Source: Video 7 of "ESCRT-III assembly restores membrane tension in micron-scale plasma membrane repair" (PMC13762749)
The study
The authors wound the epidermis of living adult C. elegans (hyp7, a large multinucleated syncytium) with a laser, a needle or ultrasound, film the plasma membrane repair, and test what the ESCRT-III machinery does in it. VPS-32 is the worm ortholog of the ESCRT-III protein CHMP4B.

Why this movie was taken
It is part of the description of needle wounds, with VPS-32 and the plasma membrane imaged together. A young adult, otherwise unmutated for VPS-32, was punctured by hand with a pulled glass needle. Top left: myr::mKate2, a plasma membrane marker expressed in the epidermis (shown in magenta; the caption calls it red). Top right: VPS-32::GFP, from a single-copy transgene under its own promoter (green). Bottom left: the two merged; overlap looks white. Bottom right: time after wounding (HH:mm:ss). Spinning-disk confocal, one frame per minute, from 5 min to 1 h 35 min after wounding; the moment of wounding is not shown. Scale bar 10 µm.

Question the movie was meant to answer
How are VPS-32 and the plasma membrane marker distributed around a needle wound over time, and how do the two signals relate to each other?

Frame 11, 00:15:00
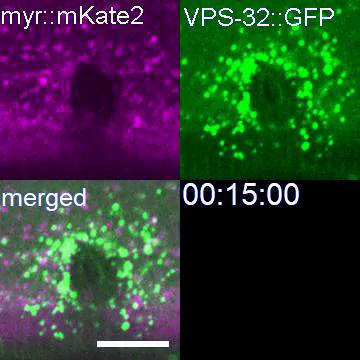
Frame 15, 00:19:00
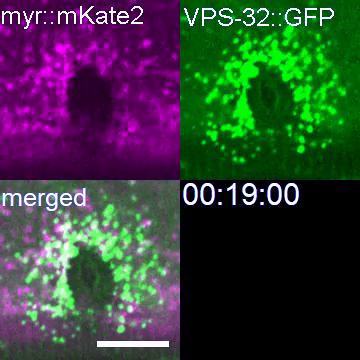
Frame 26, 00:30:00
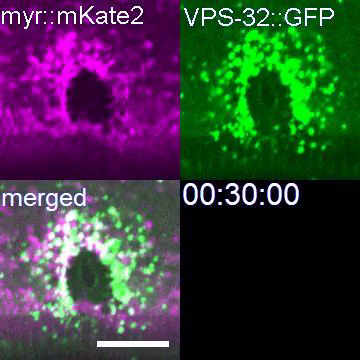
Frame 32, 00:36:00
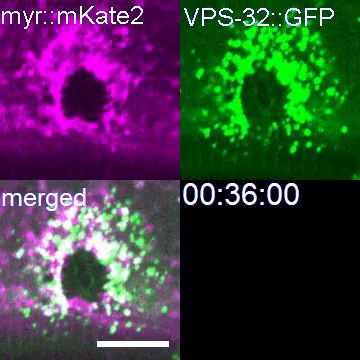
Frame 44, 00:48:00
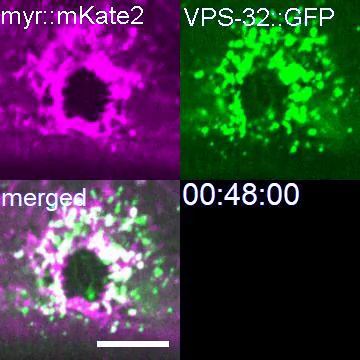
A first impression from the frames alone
Membrane marker spreads around the rim as a directional front over a VPS-32 band already in place. Seen: VPS-32 forms a thick band on the late flank by about 23-28 min, when that band is poor in myr::mKate2. Double-positive material starts on the upper early flank (19-23 min), covers the arch (25-30 min), enters the top of the late flank (33-35 min), then reaches its lower end (about 38-41 min). The lower early flank also converts after its upper part. The notes treat this as two flanks with different lags, but the order of conversion looks like one spreading front. Inference: VPS-32 compartments may become competent early, while membrane arrives by lateral spread or from a source on one side. Alternatively, each sector matures on a clock set by when its VPS-32 arrived. These make different predictions: position along the rim versus local VPS-32 age.

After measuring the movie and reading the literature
Membrane marker builds unevenly around a needle wound
Around one needle wound in a worm's skin, the membrane marker brightened up to about 20 minutes earlier on one side than on the other, after the repair protein VPS-32 in 20 of 24 sectors of the rim and before it in 4 lower sectors, and the movie cannot show whether it spread as a travelling front.

What could not be tested comes first. This is one needle wound, shown as clipped display images without z-stacks. No other movie shows a needle wound in both channels at these times, and the one large laser wound that can test the claim shows no clear angular order. The cause is therefore open.

When the needle punctures the epidermis, VPS-32 gathers round the hole and membrane marker builds up there. The first reader saw the marker spread as one front over VPS-32 already in place.

The order is real in this movie. VPS-32 arrives at 7-10 min in the upper left and 13-16 min at the lower right; the marker arrives at about 19 min in the upper left, 23 min over the arch, 30-36 min in the upper right and 40-43 min in the lower right. It survives far-field normalisation. The share of VPS-32 signal that is double positive rises on the left well before the right. A step in all sectors at 19 min makes the first onset look sharper than it may be.

The description then needs two corrections. VPS-32 comes first in 20 of 24 sectors; in 4 lower sectors the marker comes first, and forms a band there with VPS-32 hardly changing. And the course is not smooth: mid-left sectors lag their neighbours, and a second arm runs along the bottom.

Front and clock cannot be separated by onset order. Position beats local VPS-32 timing in 22 of 24 analysis settings and loses in 2, but any smooth one-sided gradient fits one seed as well (p=0.62). Puncta away from the rim give a mixed answer: in 1 of 4 sectors they convert with the rim, in 3 of 4 they lag it. The first suits build-up in place; the second leaves a rim-led process possible. The VPS-32 clock is weak: lags run from 3 to 26 min and turn negative below.

Focus remains a serious rival. VPS-32 is bright on the right flank long before the marker, and far-right sharpness is flat, but sharpness at the lower edge halves during the lower-rim rise, and far-right marker dims.

The paper reports the general sequence, with VPS-32 before vesicle recruitment and marker overlapping VPS-32; earlier work reports local accumulation. I found no sector timing in the passages read, and no figure image could be opened. I favour uneven local build-up at about 45%, as inference. What is new is small: an order and a marker-first segment in one wound.

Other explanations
1. Lateral front along the rim (the reader's reading), about 20%. For: distance from a seed near 120-150 deg ranks mKate2 onset (best rho 0.71-0.98 over 24 settings); outer puncta lag the rim in 3 of 4 sectors. Against: observed 0.81 is no better than phase-randomised smooth profiles (median 0.81, p=0.62), so any one-sided gradient would do; mid-left lags. On a near-circular rim a front and a linear gradient give the same ranks, so onset order alone cannot decide.
2. Each sector on a clock started by local VPS-32 arrival, about 10%. For: onsets correlate (0.61-0.80); in 2 of 24 settings (24 sectors, widest zone, high threshold) VPS-32 beats position (partial 0.39-0.41 against 0.25-0.26). Against: position beats VPS-32 in 22 of 24 settings; 3 of 24 rotations match the observed correlation; with normalisation, lag runs from 3 to 26 min in 20 sectors, is negative in 3 and undefined in 1.
3. Focus tilt, plane change or cell depth setting when each side is seen, about 25%. For: dark blurred column below the hole early; all-sector step at 19 min; animal shift in frames 29-37, 33-41 min; far-right mKate2 falls from 118 to 92 while far-left holds; right-half mKate2 sharpness including the flank rises from 0.070 to 0.096 by 35 min; GFP sharpness at the lower edge of the field halves between 29 and 34 min on the left (0.098 to 0.043), during the lower-rim rise. Against: VPS-32 is bright on the right flank 13-26 min before the marker; far-right mKate2 sharpness away from the ring is flat or falling (0.079 to 0.075 at 24-39 min).

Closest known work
Nearest opened: PMC13762749 (source, passages): same sequence in aggregate form (VPS-32 before vesicles, membrane accumulating with it); no angular order. PMC10176212 (opened, passages): same epidermis and needle wounds; myr::mKate2 and PH::GFP rise together at the periphery from 15 min to 3 h, PH::GFP locally and not from neighbours; no VPS-32 or angular analysis in the passages read. PMC7855202 (opened, passages; review): sequential ESCRT-III, SYX-2, EFF-1 recruitment, in time only. PMC7043892 (opened, passages): membrane domains regroup towards a laser wound in 15-30 s. PMC13374510 (search abstract only): annexins, then CHMP2B, in human cells. Meng 2020 and Wang 2022 were not found in the searches. Left as new: the sector-by-sector order, and 4 of 24 sectors with marker first, in 1 wound.

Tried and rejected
A single travelling front: one-seed fit no better than a phase-randomised null; not excluded, just not supported by order. Local VPS-32 clock: position does better in 22 of 24 settings, worse in 2; rotation test 3 of 24. Global brightness drift: the order survives far-field normalisation. My own area-wide gradient: holds in only 1 of 4 sectors, so narrowed. First Video 6 kymograph lost the hole after about 60 min; redone, where one sector (101 deg) gave no valid onset. Figure viewing refused.

